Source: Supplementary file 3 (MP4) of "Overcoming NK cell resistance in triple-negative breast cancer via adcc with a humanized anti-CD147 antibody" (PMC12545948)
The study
The authors co-culture human breast cancer cell lines with immune cells from healthy donors and test what HuM6-1B9, a humanized antibody against the surface protein CD147, does to killing by natural killer (NK) cells.

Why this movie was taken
It is one of three live-cell videos of the apoptosis assay. MDA-MB-231 cells (human triple-negative breast cancer line) were plated overnight, loaded with a caspase-3/7 activity dye (PhenoVue 505, green; signals caspase-3/7 activity, a marker of apoptosis), then mixed with primary human NK cells. The three conditions in the assay are medium without antibody, HuM6-1B9, and control human IgG (hIgG); the figure images use 10 µg/mL antibody. The file carries no label, so which condition this is remains unsure. Single panel, Operetta CLS high-content imager, 100× magnification. Cells appear grey; the paper does not say how the grey channel was made. The related figure shows 0, 4 and 6 h of co-culture; the movie's frame interval and scale are not given.

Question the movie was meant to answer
Does caspase-3/7 signal in the target cells change over time in co-culture with NK cells under this condition, and if so, when and in how many cells?

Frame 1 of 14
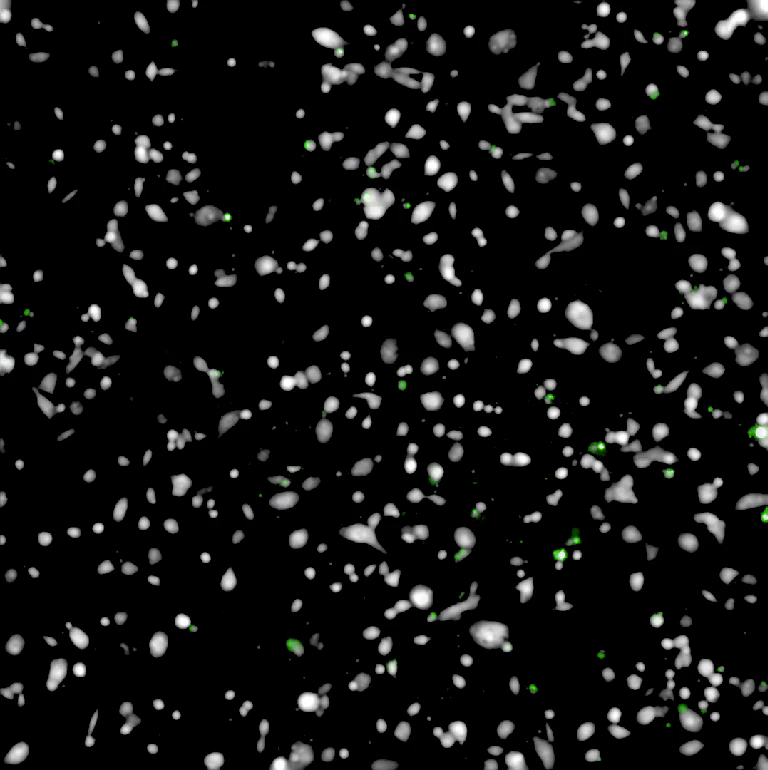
Two human cell types share this dish: adherent MDA-MB-231 breast cancer cells, the targets, and smaller NK cells added as killers. In general, an NK cell crawls over a target, weighs activating against inhibitory signals, and if activation wins, forms a synapse and releases perforin and granzymes; death-receptor ligands offer a slower route. Both can activate caspase-3/7 in the target, which cleaves the dye's substrate and makes it fluoresce. CD147 is a surface glycoprotein found on many tumour cells and also on leukocytes, so an antibody against it could act on either partner, or recruit NK cells through CD16. Whether this dish received HuM6-1B9, control IgG or no antibody is unknown.

At this point most cells show no detectable caspase activity. The larger oval, spindle-shaped or branched bodies are probably cancer cells, many still elongated as if attached, and the many small round ones are probably NK cells, though size alone cannot prove this. Several small bodies already touch larger ones, so contact is possible, but contact is not yet killing. Caspase-3/7 signal is confined to a few dozen mostly small, scattered spots, some against grey cells. These probably include cells or fragments dying from handling or early attack, and set the baseline for any later rise.

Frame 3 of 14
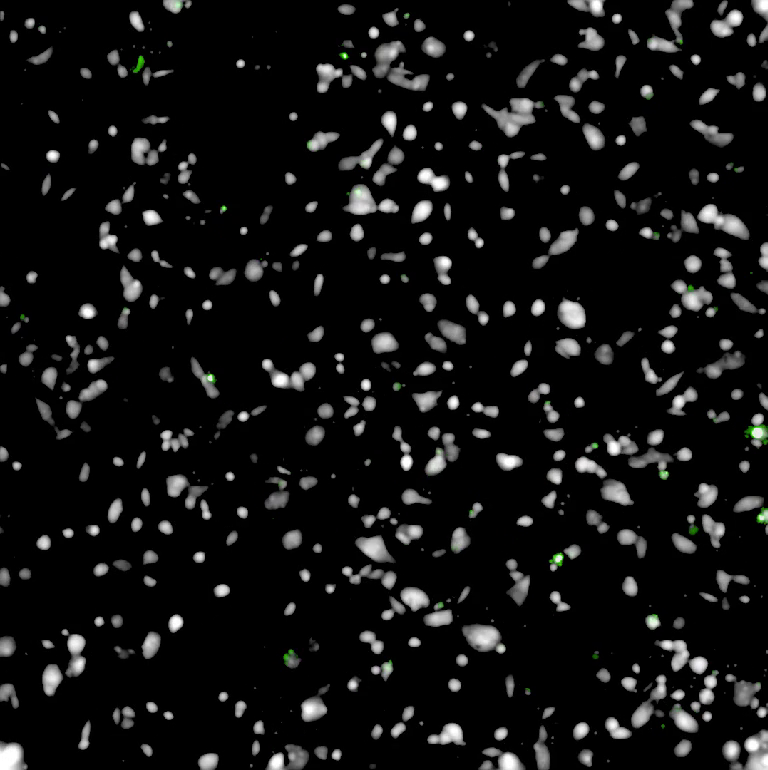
Death in this dish is still local, and the starting caspase-3/7 signal falls instead of building: positive spots drop by about a third and their summed signal by about 40% from the first frame. Many of those spots were probably fragments that lost dye or drifted off, as the field also jumps slightly after frame 1. A few cells do progress. At the upper left, a positive patch at the edge of a grey cell is followed by a separate, strongly positive sliver with almost no grey signal, probably part of a dying cell. Low in the field, an already positive body goes from compact to a cluster of bright lobes, as expected when caspases cut the cytoskeleton and the cell blebs.

Two large caspase-negative cells are lost, each beside a small positive spot. One at upper left is reduced to bits by frame 2, and a brighter one near the top leaves only a small faint body by frame 3. Neither lit up, so they may have lysed without detectable caspase activity, detached, or moved out of view. Meanwhile many probable cancer cells reshape their outlines and small round cells change neighbours, so most of the culture is alive and motile, with contacts not yet producing widespread killing.

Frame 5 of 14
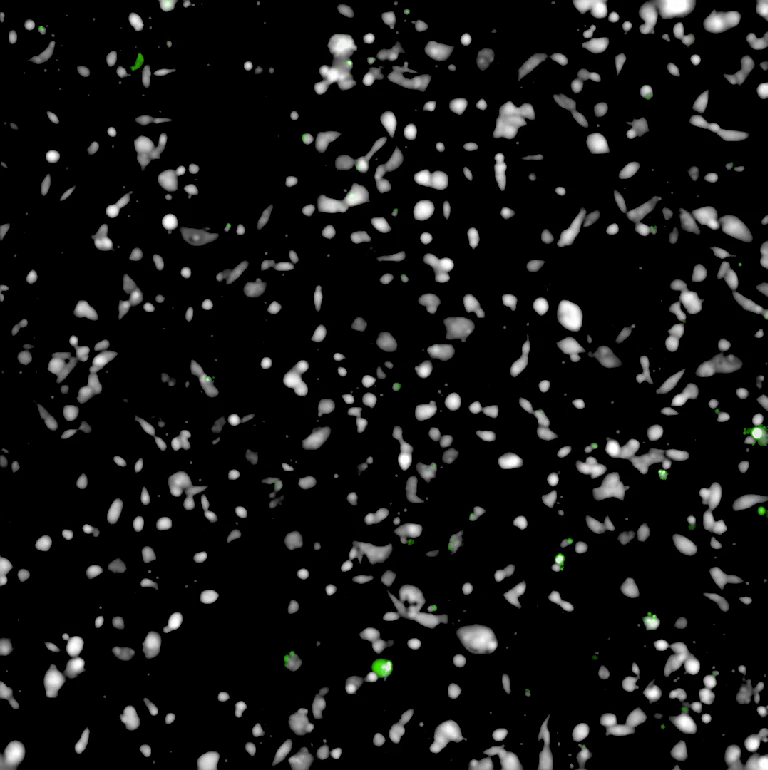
Apoptosis is still proceeding one cell at a time, but two dying cells now reach a swollen stage. Low in the field, a small, weakly caspase-positive body becomes lobed and then a larger, strongly positive sphere with small grey cells touching it. Caspase-3/7 is thus cleaving dye while the body blebs and then balloons, probably as its membrane weakens. The neighbours could be NK cells, but their contact does not show who triggered the death. At the right edge, another positive cell balloons, then shrinks to a small positive remnant by the current frame, consistent with rupture (secondary necrosis), although partial loss from view is possible.

On one elongated cell near the left-centre, a positive spot shrinks while the cell keeps its shape, so the spot was probably a dying small cell or fragment lying on it. At both places where a large caspase-negative cell had vanished, a large grey body is present again, so those losses need not have been lysis: the cells may have lifted off and settled back, or neighbours moved in. New activation is roughly offset by fading remnants, so no culture-wide killing wave is evident.

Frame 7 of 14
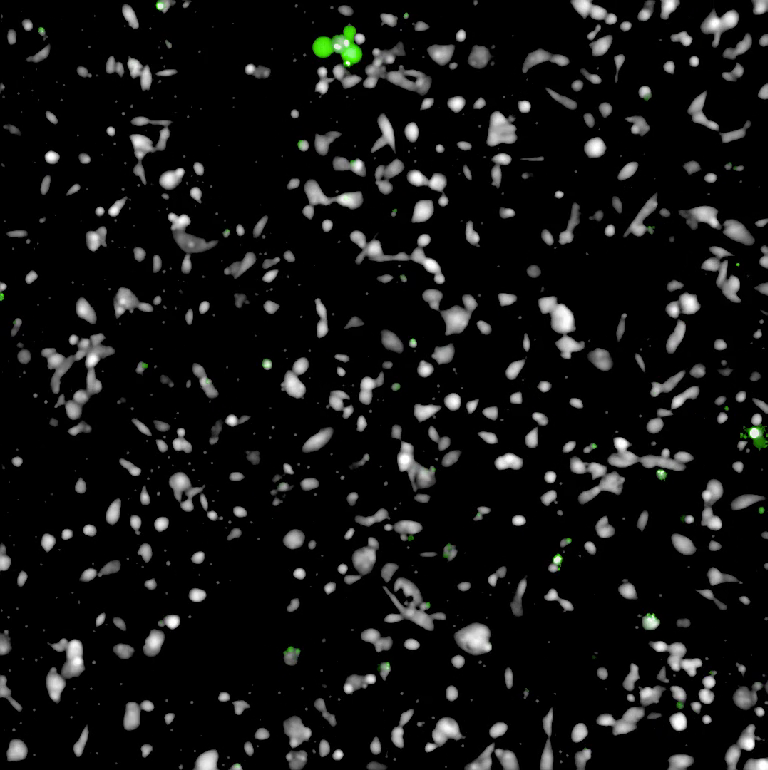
A cell in the clump near the top goes from faintly to strongly caspase-3/7-positive and balloons within a single frame interval. In frame 6 the large grey body there carries only faint positive specks, with one stronger spot beside it and small cells around it. One frame later the grey body has shrunk to a core flanked by two large spheres and a smaller lobe, all filled with cleaved dye but with little grey signal of their own. They are therefore probably fluid-filled blisters from one or two dying cells: executioner caspases switch on, then blebs swell as the membrane weakens. The small neighbours could be NK cells, but no kill can be assigned to them.

Low in the field, the earlier swollen sphere first dims, then collapses to a small, weak remnant, supporting rupture with loss of cleaved dye. At upper left the positive sliver is no longer visible, but a grey cell now occupies its place, so it may be covered and not lost. Left of centre, a small round cell that was caspase-negative until frame 5 turns weakly positive, so some dying cells may be NK cells. This single ballooned group gives about 60% of all signal; the rest of the dish has not risen, so this is not a culture-wide wave.

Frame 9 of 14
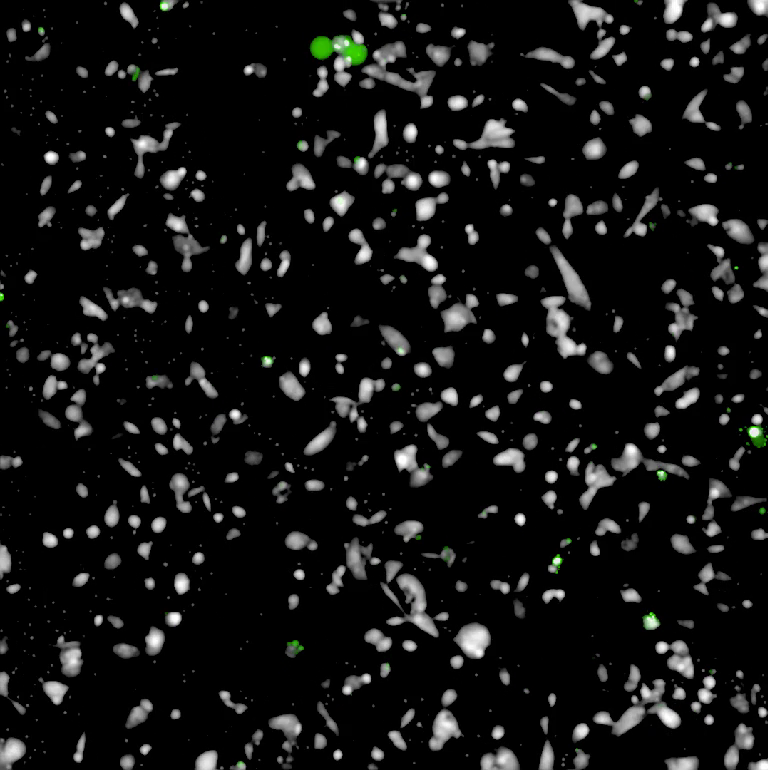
Caspase activation slows to isolated small events, while the ballooned group near the top persists and keeps the dish's total signal near its highest level. Its two large spheres keep their size but dim by roughly a fifth, and a small upper lobe is lost, so they are probably leaking cleaved dye slowly; dilution by further swelling would have enlarged them. The earlier sphere low in the field collapsed instead, so swollen bodies here do not all fail at the same speed. Left of centre, the small round cell becomes much more strongly positive in frame 8, and stays positive without ballooning.

Near the centre, an elongated caspase-negative cell lengthens until its tip meets a caspase-positive spot that was already beside it, and the spot stays there. The cell may be crawling over or taking up an apoptotic fragment, and the signal does not spread through it, so this is not evidence of a new kill. The positive sliver at upper left shows again between grey cells where it lay before, so it is probably the old remnant uncovered.

Most cells remain motile: a thin bridge between two bodies thins and breaks. A long caspase-negative cell newly appears beside another clump, having probably spread or settled there. No culture-wide rise in apoptosis is evident.

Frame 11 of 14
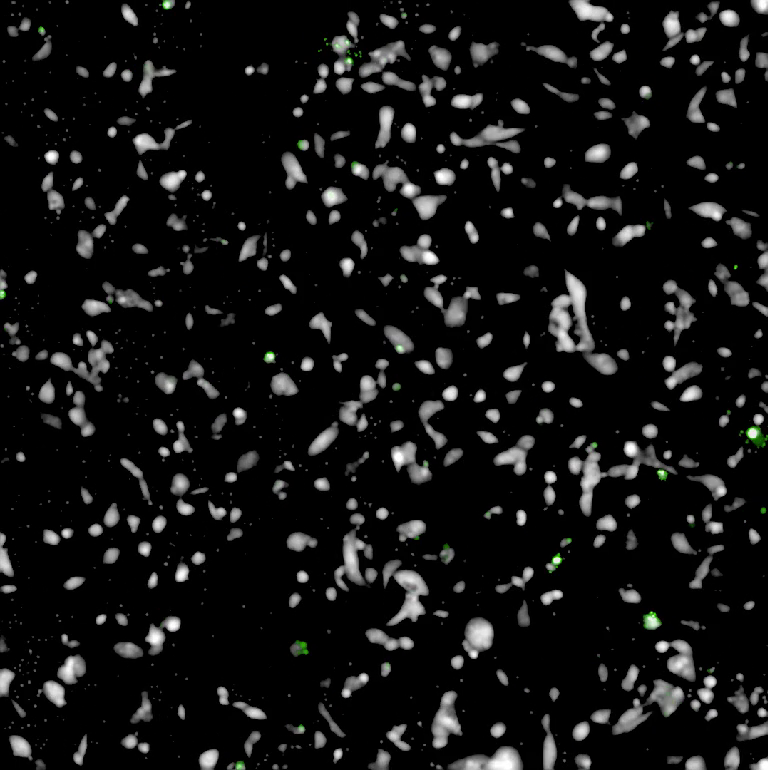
The ballooned group near the top now fails, completing the movie's largest death event. Its spheres stop holding caspase-3/7 signal evenly: they first dim and turn granular, then by the current frame collapse into tiny positive specks around a grey body that remains. Dye inside an intact sphere should stay put, so this probably reflects membrane rupture (secondary necrosis), with cleaved dye escaping and fragments left behind. The sphere low in the field ended similarly, only sooner.

New activation does not replace this loss, so total signal falls to about half of its frame 9 level without sign that any cell recovered. Only a faint small spot is new, low in the field, on a grey cell that then moves off or breaks up. The sliver at upper left is hidden again where a grey cell with a faint positive tint now lies.

At left, a large spread caspase-negative cell, earlier touched by small cells, shrinks and breaks into pale pieces. It may have lysed without detectable caspase activity, but detachment is not excluded.

Right of centre, a caspase-negative spindle cell slides along a clump, draws out a thin tail, then retracts it, as migrating cells do. The cell near the centre still carries its positive spot without lighting up, which further argues against a kill there.

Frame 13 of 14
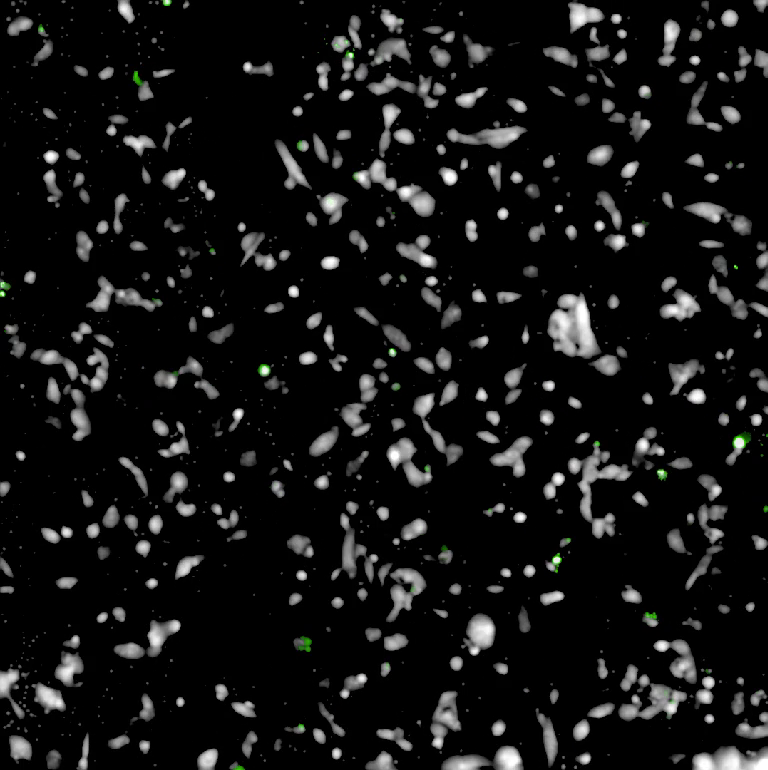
Apoptosis continues one cell at a time, and another dying cell passes from swelling to collapse. At lower right, a caspase-3/7-positive body that had stayed compact while its signal built up slowly since the start first enlarges, doubling its signal, then shrinks to a weak remnant with a cluster of positive blebs. This repeats the earlier end stage and again fits membrane rupture with loss of cleaved dye, but after a much longer compact phase.

A different loss occurs left of centre: a large caspase-negative cell beside the small positive round cell becomes ragged and faint, then leaves only pale pieces. It may have lysed before caspases produced detectable signal, as granzyme/perforin injury can do, or simply detached; the sphere's proximity does not identify a killer.

At upper left, the curved positive sliver is exposed again beside a caspase-negative cell that shortens. It has the same size, shape and place as before, so it is probably the same old remnant and not a new death. Near the centre, the elongated cell separates from its positive spot, so uptake of the fragment now looks unlikely. Most other cells keep reshaping without signal, so caspase activation remains sparse.

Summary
NK cells can kill tumour cells by delivering granzymes through perforin pores or by engaging death receptors (PMC6092488); both routes can activate caspase-3/7, which the dye reports. In frame 1, about 40 clear spots and some smaller specks were already positive among hundreds of mostly caspase-negative cells; about a third of these were gone by frame 3. Deaths then occurred singly. A body low in the field blebbed and swelled by frame 5, then collapsed to a weak remnant by frame 7. The largest event, one or two cells in a clump near the top, ballooned by frame 7, dimmed at constant size by frame 9 and broke into specks by frame 11. A body at lower right brightened slowly from the start, ballooned in frame 12 and collapsed by frame 13. These losses probably reflect membrane rupture with dye escape, not recovery. A positive sliver at upper left came and went as grey cells moved over its place, so it is probably one remnant. At least four large cells were lost without detectable signal, by lysis, detachment or leaving view; at two of these sites a large body was back by frame 5. Most cells kept moving and reshaping, with frequent contacts but no assignable kill. Clock times cannot be given; the last frame repeats frame 13.

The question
Mostly answered for this dish: caspase-3/7 signal changes locally, with no sustained rise. Positive spots fall from about 70 (small specks included) to 45-55 and stay there. Total signal peaks around frame 8, when the ballooned group alone gives about 60%; without it the signal is flat from frame 2 to 13. About a dozen newly positive spots appear after frame 2, most of them tiny. Of the paper's other two movies, one also shows no rise (30-45 spots), while the other climbs steadily from about 30 to 280 spots with over 20 times the signal. The dye can therefore report widespread activation, and this dish behaves like one of the two low-death conditions. HuM6-1B9 is reported to recruit antibody-dependent killing of triple-negative breast cancer cells (PMC13342084), so this is probably a dish without it, but no file is labelled. Positive spots at one moment underestimate cumulative death, since ruptured cells lose signal. The movie cannot show that NK cells caused these deaths or that every dying cell was a target.

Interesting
1. Dying bodies keep their signal for very different times. Ballooned ones collapse within one to four frames, some compact ones right of centre stay positive from frame 1 to 13, and the lower-right body stays compact for some ten frames before it balloons. Compact bodies may thus be waiting to rupture and not be a separate fate. The difference is clear; the cause is open, since secondary necrosis can occur without gasdermin E (PMC12697764) and NINJ1 affects the stability of apoptotic vesicles (PMC12401683). Test with a membrane-impermeant DNA dye and loss of either protein.

2. A small round cell left of centre is caspase-negative until frame 5, turns on in frames 6-7, is brightest in frame 8 and stays positive to frame 13 without ballooning. It could be a dying NK cell, perhaps through fratricide or activation-induced death, or a rounded target. Identity is uncertain. Test by labelling each cell type differently and imaging NK cells alone with and without antibody.

3. Tiny caspase-negative particles roughly double by frame 7 and then level off near 550-600, mainly on the left. The other two movies gather even more, about 1,000, already by frame 3, and equally with and without widespread caspase activation. They are therefore unlikely to report the antibody or the amount of apoptosis; migration remnants, vesicles or settling material are more likely. Test with membrane-labelled targets and cell-free medium.

